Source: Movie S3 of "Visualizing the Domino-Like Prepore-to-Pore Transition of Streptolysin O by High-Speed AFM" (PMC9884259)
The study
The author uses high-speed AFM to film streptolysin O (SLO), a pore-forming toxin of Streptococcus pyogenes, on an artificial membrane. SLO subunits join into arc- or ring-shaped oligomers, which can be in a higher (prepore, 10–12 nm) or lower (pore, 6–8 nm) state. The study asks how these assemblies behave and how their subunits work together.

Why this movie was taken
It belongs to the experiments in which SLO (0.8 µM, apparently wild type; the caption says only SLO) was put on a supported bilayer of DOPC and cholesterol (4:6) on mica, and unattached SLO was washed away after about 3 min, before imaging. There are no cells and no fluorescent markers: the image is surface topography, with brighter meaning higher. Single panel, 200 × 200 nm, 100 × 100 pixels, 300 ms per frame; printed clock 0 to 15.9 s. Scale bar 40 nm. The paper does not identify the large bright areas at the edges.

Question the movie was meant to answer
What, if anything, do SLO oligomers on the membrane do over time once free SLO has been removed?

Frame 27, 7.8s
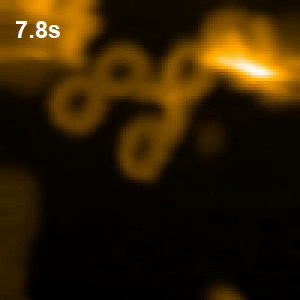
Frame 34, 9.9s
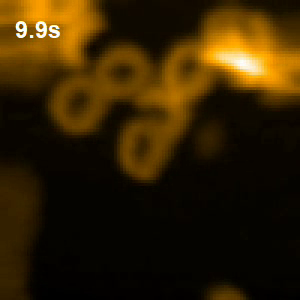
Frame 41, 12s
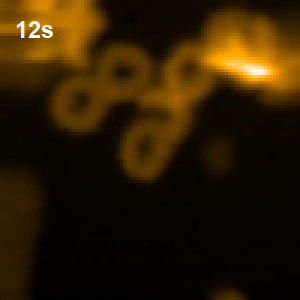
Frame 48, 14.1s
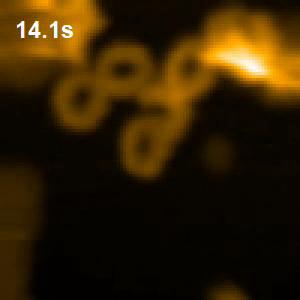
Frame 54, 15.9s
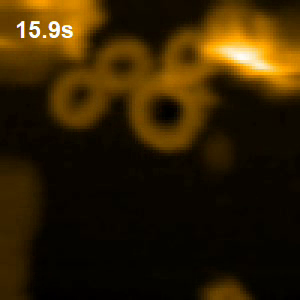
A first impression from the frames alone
The fused ring's lumen reads lower than the surrounding membrane as soon as it forms. Seen: at 15.3 s, while the ring still looks incomplete, and again at 15.9 s, its centre is darker than open membrane. The closed small rings have shallower centres. At 15.3 s a pocket of comparable width, enclosed by neighbouring oligomers, reads near membrane level. Easier tip access alone should bring a reading down to membrane level, not below it. Inference: lipid may have been cleared from the lumen during or just after fusion, so ring reorganisation could be coupled to perforation. An arc whose open side was sealed by lipid could also become a full pore. Feedback undershoot behind the wall is the main alternative.

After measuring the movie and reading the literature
Merged toxin ring has a sunken centre
In the one merger filmed, an arc and a small ring of streptolysin O join into a wider ring whose centre reads about a nanometre below the surrounding membrane, a depth the paper already reports for many pores, and whether the joining emptied it is untested.

What cannot be tested comes first. The files hold no retrace, no unclipped heights, no leakage or conductance, and one merger. The cause of the dark centre is therefore inference.

Streptolysin O makes arcs and rings that insert into cholesterol-rich membrane and open holes. Here an arc and an oval ring, both in the inserted state according to the author (Fig. S3), join at 15.3 s into one larger ring. The first reader saw that its centre is darker than open membrane and suggested that lipid was cleared as the pieces joined.

The dark centre is there in 3 of 3 frames after 1 of 1 merger. The lowest lumen pixels are at the bottom of the display scale; membrane on the same scan lines is 11-14 levels higher, or 7-10 by block means. A wider pocket crossed by the same lines in frame 52 reads membrane level. The minimum is central and the right flank is flat, which disfavours undershoot. A 3-4 level dip on some left-flank rows means it is not excluded. Depth is about 1 nm or more, clipped.

The timing argument is weak. Small rings of 24.6-27.4 nm read above membrane in 22 of 22 sampled ring-frames, but a tip that cannot reach the floor would give this too. One partner, gaping to 28.8 nm at 3.9 s, fell from a floor of 38 to 0 and returned to 50 at 4.2 s when it narrowed. This is one clipped frame of one partly open ring; it fits tip access but does not prove a hole. The change with width is abrupt, and width predicts floor only loosely among the small rings. In Movie S1 the wider lumens are also the dark ones, yet wide-and-empty and narrow-and-filled rings would look the same. I therefore call the mechanism undecided.

The paper already has the main point. It reports pore-state lumens at 0.4 and -1.3 nm and attributes the lower group to lipid loss. Its figure of this event shows the dark lumen, and its profile starts lower inside than it ends outside, although its zero is unstated and the outer end may be raised. None of the 5 other movies opened contains a merger or a lumen resolvably below membrane; S1 is consistent. In suilysin, both arcs and rings perforate and measured depth depends on the tip.

An ordinary lipid-depleted pore, readable because it is wide, is the best guess (about 65%). Perforation caused by merging (about 10%) rests on one event in the last three frames. What is left as new is that timing alone.

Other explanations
1. Lipid cleared during or just after merger (about 12%). For: the first resolvable below-membrane reading in the target area is in the merger frame, 1 of 1. Against: one partner already reached the display floor 11.4 s earlier (clipped); suilysin arcs perforate before closure; no time-resolved lumen reading before merger exists. Untested by leakage or repeats.
2. Feedback undershoot or line-levelling (about 10%). Against: same-row membrane and pocket at normal level, minimum central, right flank flat. For: a 3-4 level dip on some left-flank rows, and no retrace.
3. Lipid still present but thinned, pulled down by inserted hairpins or pressed by the tip (about 13%). The clipped depth of about 1 nm is less than a bilayer and cannot exclude it; the author proposes pulling down for the 0.4 nm class.

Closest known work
Nearest: PMC9884259 (source, opened): same toxin and same event, below-membrane pore-state lumens attributed to lipid removal. Left over: only the timing, that the drop is first resolvable in the merger frame (1 event).
PMC4381977 (suilysin, opened by passages): arcs and rings both enclose membrane depressions, tip-dependent in depth, in many cases over 2.2 nm, same in trace and retrace; lipid ejection seen. Differs: arcs in pore state were stable and interlocked arcs did not merge.
PMC4841516 (listeriolysin O, opened by passages): membrane disruption from arc-decorated edges; nothing on merged-ring lumens in the passages read.
PMC4043118 and PMC9095878: abstract openings only, not opened; pneumolysin arcs as pores, and gasdermin-A3 variable oligomers.

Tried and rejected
Low-pixel search over all frames: not relied on for frames 1-11, where it returned unlocated pixels; raised reference rows near the bright top-right object are suspected, not shown.
Automatic lumen finder on other movies: fails where lumens join black background, and output was cut off; only isolated S1 frame 1 lumens are used. Manual windows used for S1.
Undershoot and levelling: tested with same-row membrane, flanks and one pocket; disfavoured, not excluded.
Floors of small rings as proof of lipid: rejected, because aperture and lipid content cannot be separated.
My first version said the mechanism was partly supported and the ordinary-pore reading 75% likely; both lowered because the aperture test is one frame of one ring, and clipped.
No tool calls remain for further tests.

